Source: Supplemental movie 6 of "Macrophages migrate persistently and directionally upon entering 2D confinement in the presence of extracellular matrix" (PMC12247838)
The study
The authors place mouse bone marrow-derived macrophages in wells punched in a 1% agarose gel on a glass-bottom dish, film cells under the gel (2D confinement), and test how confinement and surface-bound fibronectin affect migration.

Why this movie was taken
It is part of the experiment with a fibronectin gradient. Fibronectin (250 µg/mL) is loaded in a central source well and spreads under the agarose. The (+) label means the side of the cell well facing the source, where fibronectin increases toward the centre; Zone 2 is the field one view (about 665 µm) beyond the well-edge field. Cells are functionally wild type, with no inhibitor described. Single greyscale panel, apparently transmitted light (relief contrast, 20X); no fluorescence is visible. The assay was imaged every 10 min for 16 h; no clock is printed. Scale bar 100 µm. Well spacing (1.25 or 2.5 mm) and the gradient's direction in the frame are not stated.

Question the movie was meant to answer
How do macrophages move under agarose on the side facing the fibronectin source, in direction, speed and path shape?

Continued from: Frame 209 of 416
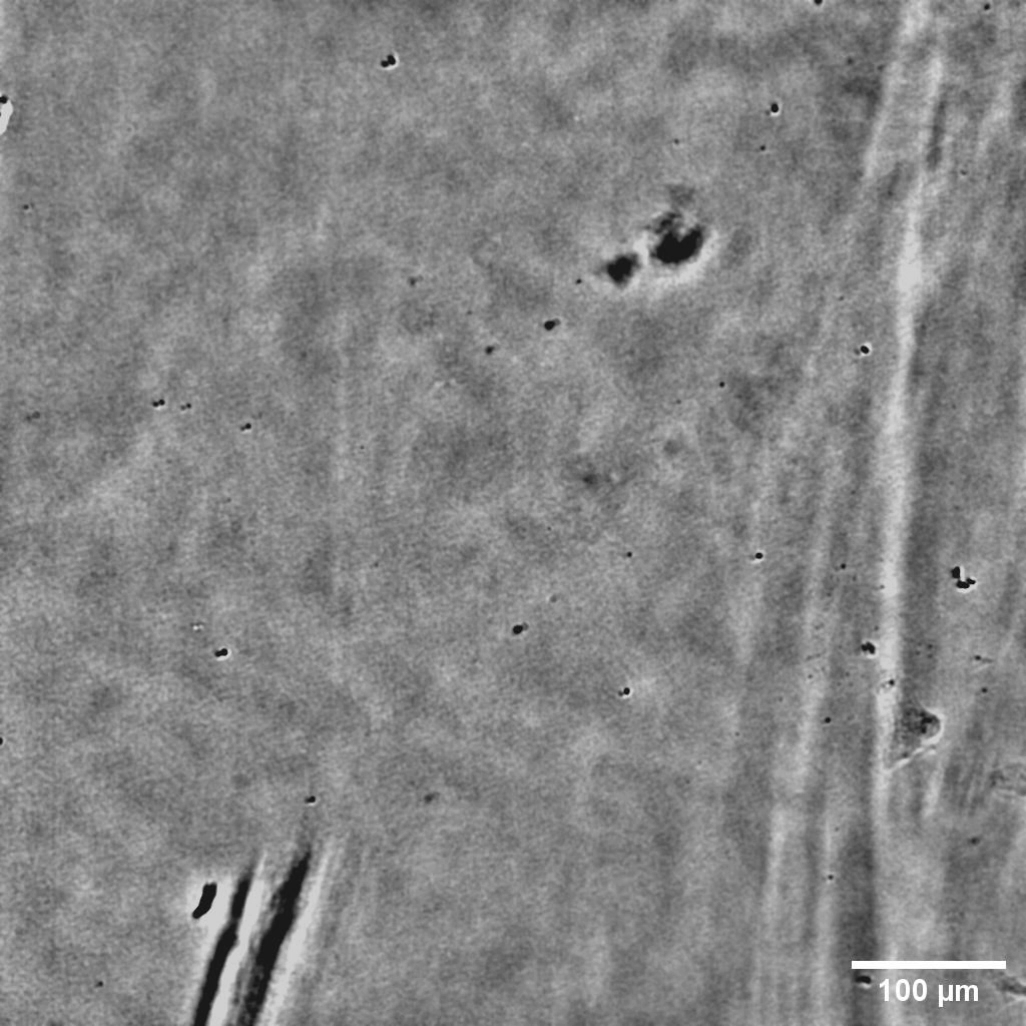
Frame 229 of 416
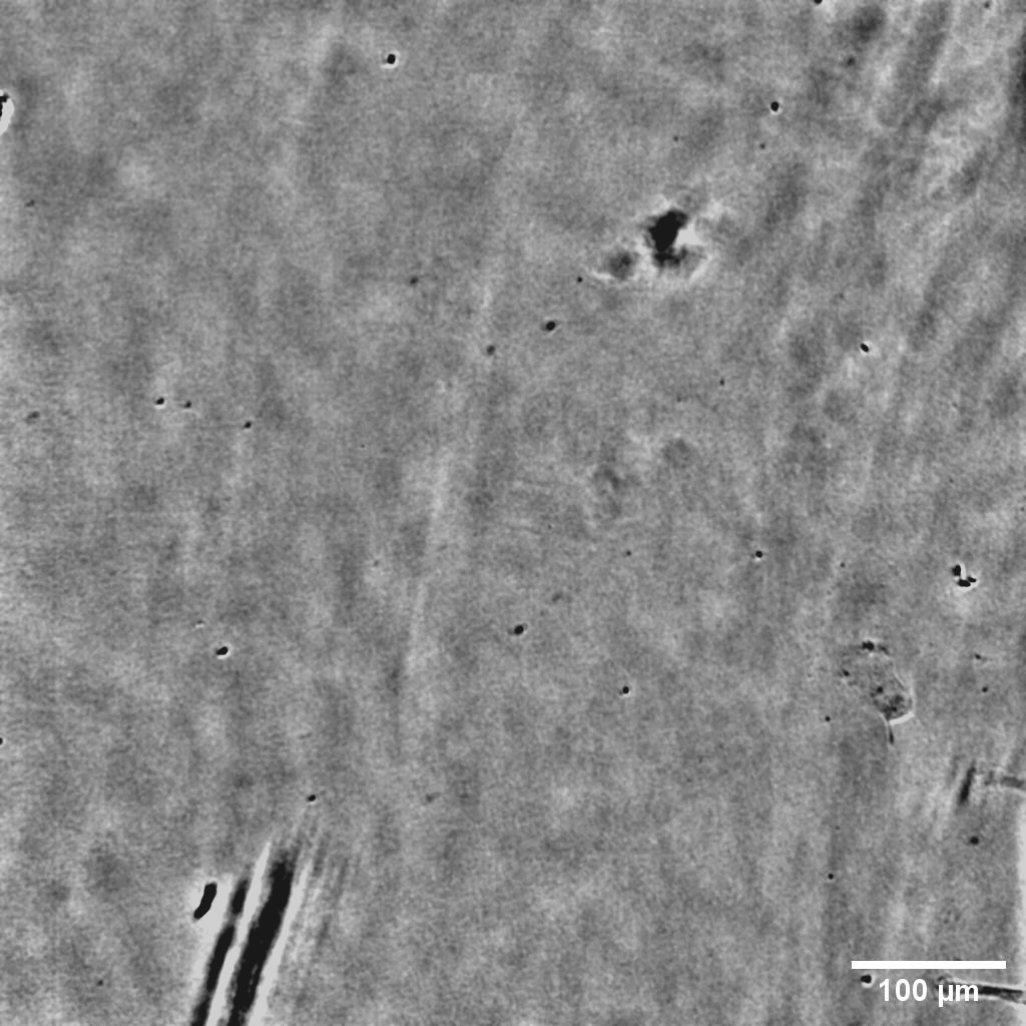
The first macrophage has resolved its stall by turning and repolarising. Instead of spreading along the strong band, it builds a broad, grainy fan diagonally inward, toward and then among the small specks, while the pointed corner on its other flank withdraws. Probably one of the competing lamellipodia has won, and actin assembly is now concentrated there. The front gains about 40 µm, while the thick, bright-edged rear follows by about 20 µm and ends with a short, thin retraction tail. This takes 40 min, so the body moves at about 0.5 µm/min.

The fan was already advancing over the band before that band abruptly faded with much of the background, so I overrated the band as a barrier; a focus or gel change may have exposed more of the fan.

The second cell's front has narrowed to a slender process near the streaks, and another thin process reaches in farther along the same edge, but neither shows a body.

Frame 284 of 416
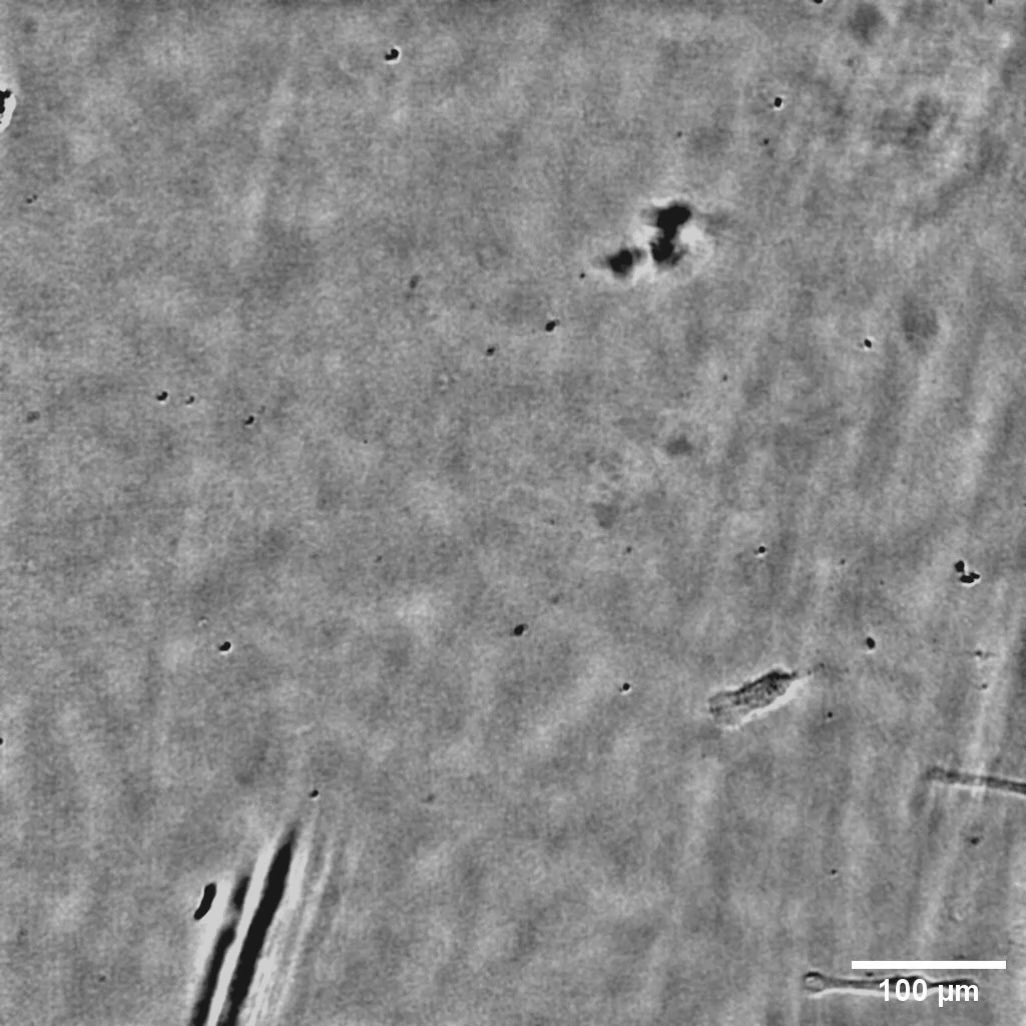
The first macrophage keeps crawling inward, but it steers back from its earlier diagonal, so that turn was a temporary detour. Its broad fan swings straight inward and then slightly toward the opposite flank, while the body narrows into a slender shape. The front gains about 85 µm and the rear about 70 µm in 130 min, or 0.55-0.65 µm/min. The front often runs ahead first, stretching the cell to about 70 µm. The rear then catches up and leaves a thin tail, as expected if rear adhesions release late under myosin contraction. A speck at the fan's edge stays behind, so the cell neither engulfed it nor carried it away.

Two more cells follow from the same side. The slender process beside the streaks lengthens by about 35 µm. The other reaches roughly 90 µm further in behind a rounded knob, and its rear has now cleared the field edge, so it is a whole slender cell about 110 µm long. All three head broadly inward, which fits dispersal from the cell well as well as fibronectin guidance.

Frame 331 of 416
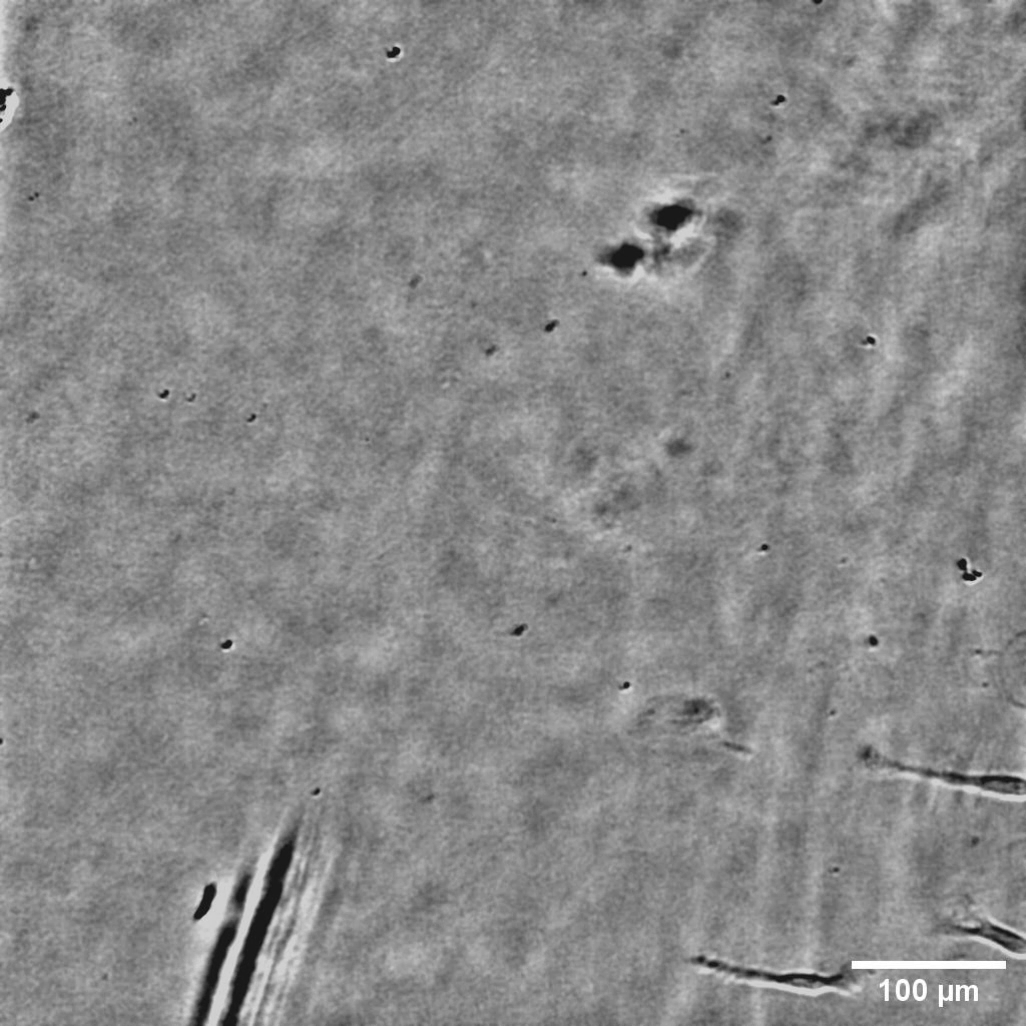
More macrophages are invading from the same side, and two migration shapes now coexist. Over 110 min, the first cell stalls, then spreads into a thin, low-contrast fan with a rounded, darker rear that probably holds the nucleus. Its tail swings to the other flank as the cell turns to head straight inward; the tail tip then lags while the body moves on, suggesting slow rear detachment. Front and rear gain about 50-60 µm, or about 0.5 µm/min.

The followers are slender. The process beside the streaks advances about 45 µm and brings in a thicker spindle-shaped body, so it was the leading end of a migrating cell. The other, a whole cell roughly 100-110 µm long, gains about 75 µm at its tip and slightly more at its rear, nearly 0.7 µm/min. Their blunt or knobbed tips probably carry small protrusive fronts. A fourth tapered cell enters nearby, and a faint arc beside the streaks may be another front.

The shared inward heading still cannot separate fibronectin guidance from dispersal.

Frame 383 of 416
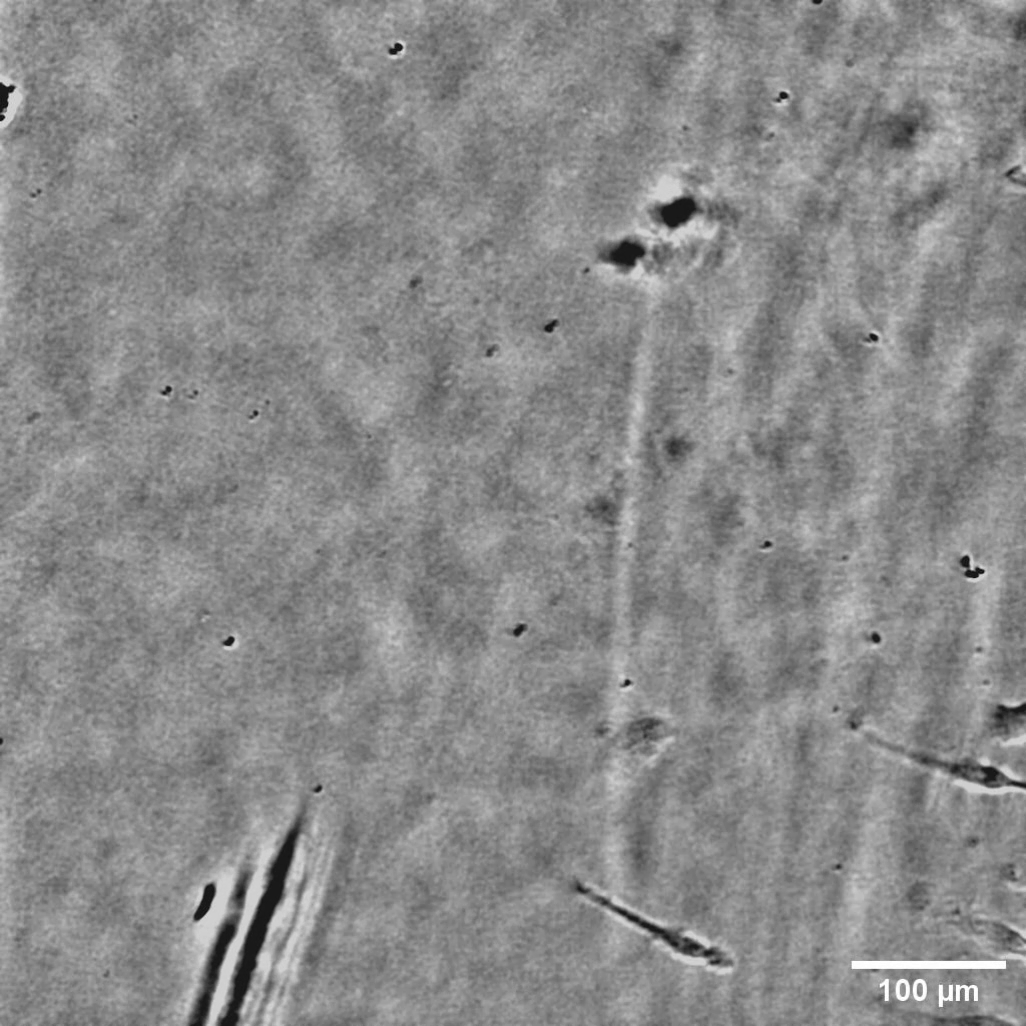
The macrophages now differ sharply in persistence, and the leading follower has overtaken the first arrival. Over 2 h, this slender cell turns gradually onto a diagonal. Its tip gains about 90 µm and its rounded rear about 75 µm, or 0.65-0.75 µm/min, so front extension and rear release stay nearly matched. The first cell moves its body only about 25-35 µm. Its trailing tail shortens gradually and is gone by the end, leaving a compact, grainy body, probably through late adhesion release and myosin contraction. It slowed before the long pale band beside it appeared, so the band did not start the stall, and the slender cell's tip crosses it.

Shape alone does not set speed: the other slender cell advances only about 20 µm as its tip swings toward the same flank. The fourth cell's dark taper withdraws, leaving a paler outline later, while new fronts enter along the same side. Recruitment continues, but fibronectin guidance remains unresolved.

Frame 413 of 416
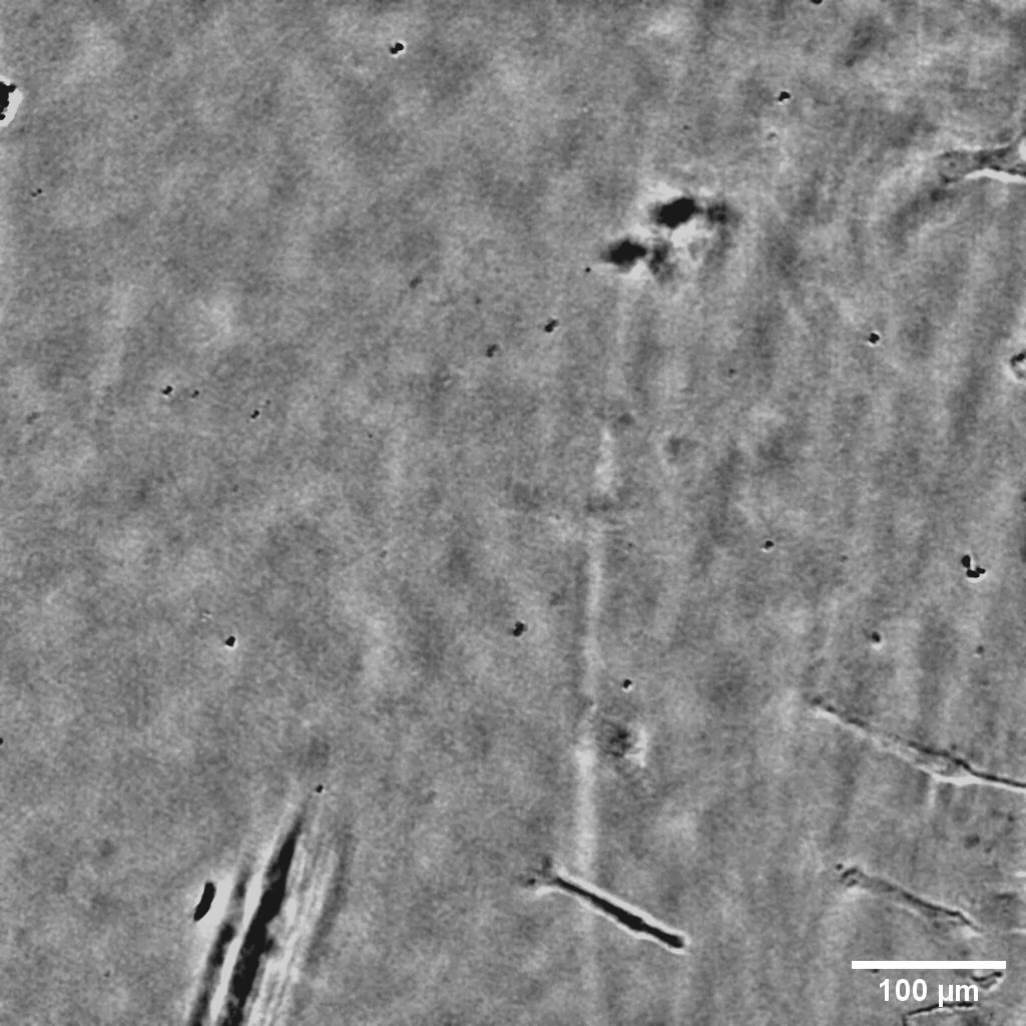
The macrophages end the 16 h assay still spreading inward, but the leading edge slows while a later arrival moves fastest. Over 70 min, the leading slender cell gains about 30-35 µm at both tip and rear, roughly 0.5 µm/min. It ends smooth and dark with a small split tip, perhaps competing protrusions. The first arrival creeps about 10-15 µm, with a brief grainy patch across the pale band that may be a failed protrusion.

The other slender cell extends its tip about 30 µm, which briefly hooks, and its thicker body follows less far. The fourth cell, previously a pale outline, elongates and comes fully into view, its tip gaining about 65 µm, or 0.9 µm/min. New cells also come in at both ends of the same side, one advancing about 45 µm level with the blurred body.

The pale band stays put, then jumps inward at the end while the cells move gradually; cells propping up the agarose could be creasing it.

The three slender cells share a similar slant, suggesting a common cue or sustained outward dispersal. Without a matched comparison, this movie cannot attribute it to fibronectin.

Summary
Macrophages under agarose must spread between glass and gel, extend a front, then release the rear. Actin assembly probably drives the front and myosin contraction the rear, but neither is labelled. The file contains 97 distinct images, which at one per 10 min is exactly 16 h.

For nearly the first 6 h, no cell could be confirmed; the faint patches then visible were focus, gel or background effects. At about 6 h (frames 151-164) the first macrophage entered from one side, probably the side of the cell well, and its whole body followed by 7.5 h (frame 194). This compact, fan-fronted cell stalled (frame 209), repolarised onto a diagonal, steered back, then slowed again. From about 8 h slender followers entered from the same side. One drew level with it at about 14 h and was ahead by 15 h (frame 383). By 16 h (frame 413) the first cell had gone roughly 260 µm inward and the leading slender tip about 320 µm, with several more cells entering. Invasion was therefore sparse, staggered and directed inward, with cells differing in shape and persistence.

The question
The movie answers this partly. Tracked macrophages moved inward from one side with no sustained return (frames 164-413), apart from withdrawn protrusions. Moving cells typically made 0.5-0.75 µm/min, with a faster episode near 0.9 µm/min and long near-stalls. The first cell's net rate was about 0.45 µm/min; the leading slender cell's tip averaged about 0.7. Paths were persistent rather than perfectly straight: the first cell turned and corrected (frames 209-284), while the slender cell curved gradually onto a diagonal (331-383). These values come from few cells. Fibronectin is invisible, so haptotaxis cannot be separated from dispersal here. In the study's media-only film of the (+) side, macrophages also enter from one side and spread inward, so inward entry alone does not need a fibronectin gradient. In its (−) film on the gradient, many cells are already present at the start and some move outward from the opposite side. The fields start with very different cell numbers, so arrival times are not a fair comparison.

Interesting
1. Compact and slender macrophages coexist, and the persistent slender cell overtakes the compact one, yet another slender cell slows for a while. The shapes may reflect different adhesion, contractility or local gel height. The coexistence is clear; the cause is unknown. Test: label actin and vinculin, measure gap height, and block α5β1 integrin or myosin.

2. Three slender cells finish nearly parallel, tilted from straight inward and roughly perpendicular to the crease (frame 413). They could share a fibronectin axis, a gel-strain axis or radial dispersal. The alignment is fairly certain in these few cells; its cause is a guess. Test: use fluorescent fibronectin, rotate the source relative to the gel cut, and include uniform or absent fibronectin.

3. The gel was probably not still. Small specks form two sheets: one drifts rigidly, as specks on glass should, while the other slides about 25 µm toward the entry side over 16 h, some 18 µm of it by frame 164. It also stretches by 1-2% along one axis. Two slipping layers are certain; that the sliding one is agarose is likely. The macrophages would then crawl against a slowly moving ceiling. Pale bands beside the first cell (frame 209 and near the end) might be creases made by cells, but bands also appeared before any cell. Test: put beads of different colours in gel and on glass, and film with and without cells.

